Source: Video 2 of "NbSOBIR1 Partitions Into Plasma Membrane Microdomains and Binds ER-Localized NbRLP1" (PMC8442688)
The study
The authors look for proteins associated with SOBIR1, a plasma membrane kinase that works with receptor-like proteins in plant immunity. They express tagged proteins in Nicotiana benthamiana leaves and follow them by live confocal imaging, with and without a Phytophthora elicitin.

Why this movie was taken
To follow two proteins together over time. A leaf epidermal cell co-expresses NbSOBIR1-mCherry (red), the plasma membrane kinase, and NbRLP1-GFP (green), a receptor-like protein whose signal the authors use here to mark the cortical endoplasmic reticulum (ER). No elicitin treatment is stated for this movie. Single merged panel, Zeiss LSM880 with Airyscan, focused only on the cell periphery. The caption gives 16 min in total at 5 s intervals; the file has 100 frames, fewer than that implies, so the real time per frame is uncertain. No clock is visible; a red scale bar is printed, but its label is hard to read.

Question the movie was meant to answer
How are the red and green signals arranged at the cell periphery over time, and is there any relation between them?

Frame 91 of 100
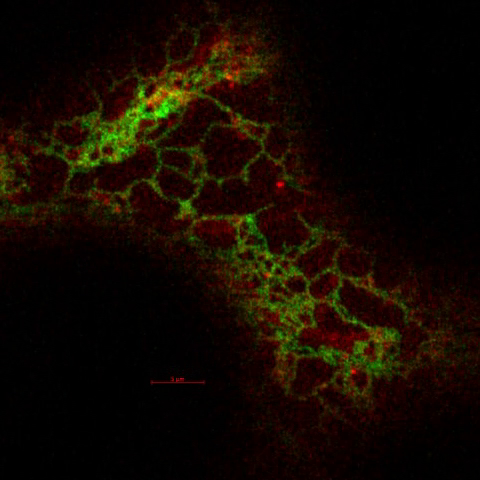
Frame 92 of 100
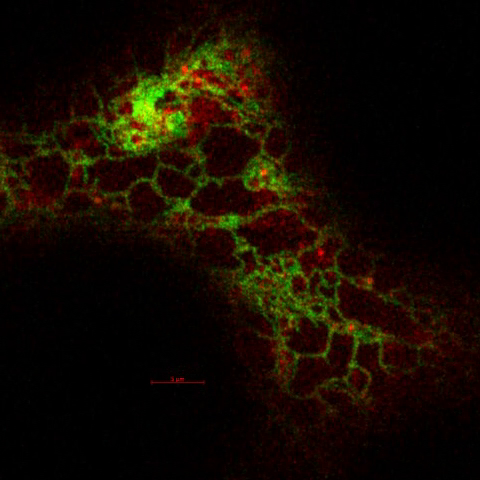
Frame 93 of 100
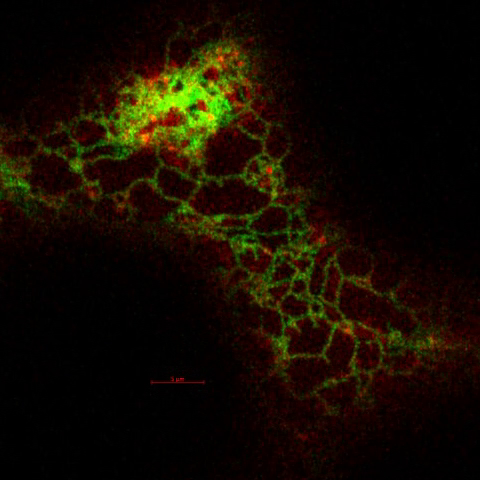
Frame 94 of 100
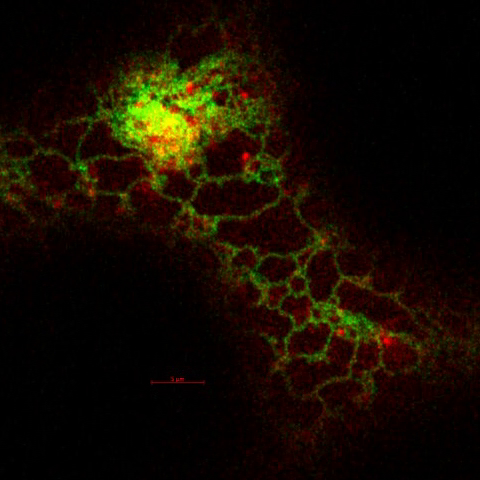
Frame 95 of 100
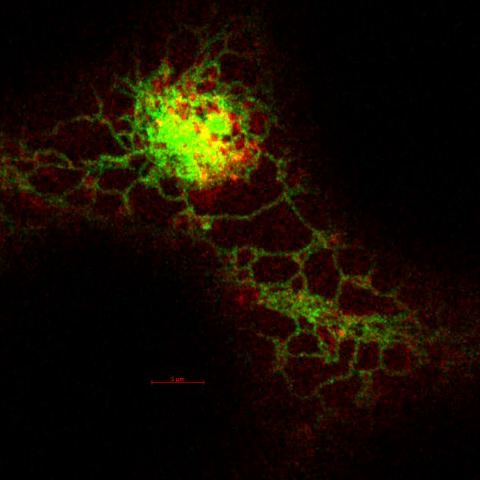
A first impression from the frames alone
A rounded ER mass about 12 µm across gathers, moves as a unit and dissolves, as if a large body passed beneath the cortex. Frames: a cable of NbRLP1-GFP becomes a compact perforated mass (92-93), rounds up (94-95), moves about 2-3 µm toward the bridge (95-96), loosens (97-98) and is open network by 99. Its roundness, size and coherent movement differ from the elongated ER streams of the earlier bursts. Known: plant nuclei are moved by actin and myosin and carry surrounding ER. Inference: the nucleus, or a plastid cluster with thick cytoplasm, may have grazed the focal layer and compressed or carried ER with it. Converging actin flows are the main alternative. No clear nuclear outline is visible.

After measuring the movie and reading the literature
A 10 µm endoplasmic reticulum clump briefly gathers
Once in one filmed leaf cell, a cable of endoplasmic reticulum swelled into a bright, roughly round clump about 11 µm across, shifted about 5 µm and broke up within some nine frames; what lay beneath it was not imaged, and a surge of flowing cytoplasm is the likeliest but untested cause.

The cause of this event cannot be settled here: there is no z-stack, nuclear marker, chlorophyll channel or actin marker, and it happens once (1 event, 1 cell, 1 movie; 0 of 1 other movie with the ER marker).

What is seen is clear. Between frames 90 and 96 a cable of NbRLP1-GFP in the upper lobe widens into a dense, perforated, nearly round mass. Area grows from 26 to 105 µm2, axis ratio falls from 4.5 to 1.16, equal-area diameter peaks near 11.5 µm, and the centroid shifts about 5 µm between frames 93 and 97; by 99 a 14 µm2 remnant is left (views). Of five episodes with an excess patch of at least 40 µm2, only this one passes 100 µm2. The lower lobe does not drift and neighbouring tubules stay sharp.

Two parts of the first reading are weaker. 'Moves as a unit' is not shown: texture inside the mass matches from frame to frame no better than with an unrelated frame, and the test also fails on other bursts, so it decides nothing. The difference from earlier bursts is mainly size and brightness; smaller compact patches occur at frames 7 and 18, and this mass itself begins as a stream.

Green gained inside the mass is several times the loss outside, so most material enters from below or the side. Red enters with it. The likeliest reading, about 55%, is a surge of streaming cytoplasm carrying its ER. Against it, the near-round 11 µm outline occurs in one episode of five, and out-of-plane gain fits other causes. A nucleus just beneath is the main rival, about 25%: the size fits, but no envelope or dark interior shows, the largest void being 1.3 µm. A local height change (10%) is also open. Two of my own supports proved weak: red and green correlate up to 0.62, so some bleedthrough is possible, and the network under the mass changed no more than in the lower lobe.

The paper reports the kind of event, 'a wave of ER sheets transit through the cell cortex', with an example in Fig. 5B, without giving a cause in the passages read. ER movement in cytoplasmic streams is reviewed and reversible ER patches under touch are published. What remains new is the size and time course of one large instance. The paper reads loss of SOBIR1 dots during such waves as possible internalisation; cytoplasm entering the plane might also hide them, which I did not test.

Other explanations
1. Nucleus with its ER rising into or just under the plane: about 25%. For: plausible size; growing then shrinking disc; bright core could be a grazed envelope; out-of-plane gain. Against: no smooth rim or dark interior; largest dark disc 1.3 µm in green, 0.7 µm in red; it starts as a cable (axis ratio 4.5) with a ragged meshwork. Saturation could hide structure, and the void search had no known nucleus to prove it on.
2. Local height or focus change bringing deeper ER into view: about 10%. Global refocus is excluded; a local change cannot be separated without z.
3. Plastid cluster in thick cytoplasm: about 5%. No plastid-sized dark bodies in the plane; the 565-615 nm filter means deeper chlorophyll would not show.
4. In-plane convergence of cortical ER alone: about 5%. Loss outside is several times smaller than gain inside.

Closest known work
Nearest: PMC8442688 (opened; source), a wave of ER sheets crossing the cortex, same movie. What is left as new: only the size, roundness and time course of one large instance.
PMC2435237 (opened): a bright ER patch forms under a microneedle in Arabidopsis epidermis within minutes, follows it, and disperses on removal. Same: reversible local ER aggregation. Differs: needs mechanical contact.
PMC5216105 (opened; review): ER remodelling plus fast movement in cytoplasmic streams; myosin XI-I moves nuclei. Same: ordinary mechanism. Differs: no 11 µm transient in the passages read.
PMC13680970 (opened): N. benthamiana epidermis; faster ER did not appear to cause general hydrodynamic drag. Relevant to whether ER masses drag other contents.
PMC4033215, PMC6395764, PMC4911103: seen in search only, not opened.

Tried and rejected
Global drift, refocus, repeated or spliced frames: rejected. Rigid motion by template matching: at the null, and no moving positive case, so inconclusive. Whole-image registration of red: false jumps caused by the mass, ignored. Nucleus- or plastid-sized voids: none found. Local network rebuilding as a sign of a passing body: dropped, since the lower lobe changed as much (0.20 against 0.25). Bleedthrough: unlikely as the sole cause but not excluded. Matching Fig. 5B Example 1 to frames: no clear match by eye. Speed: not given, because the frame interval is uncertain.

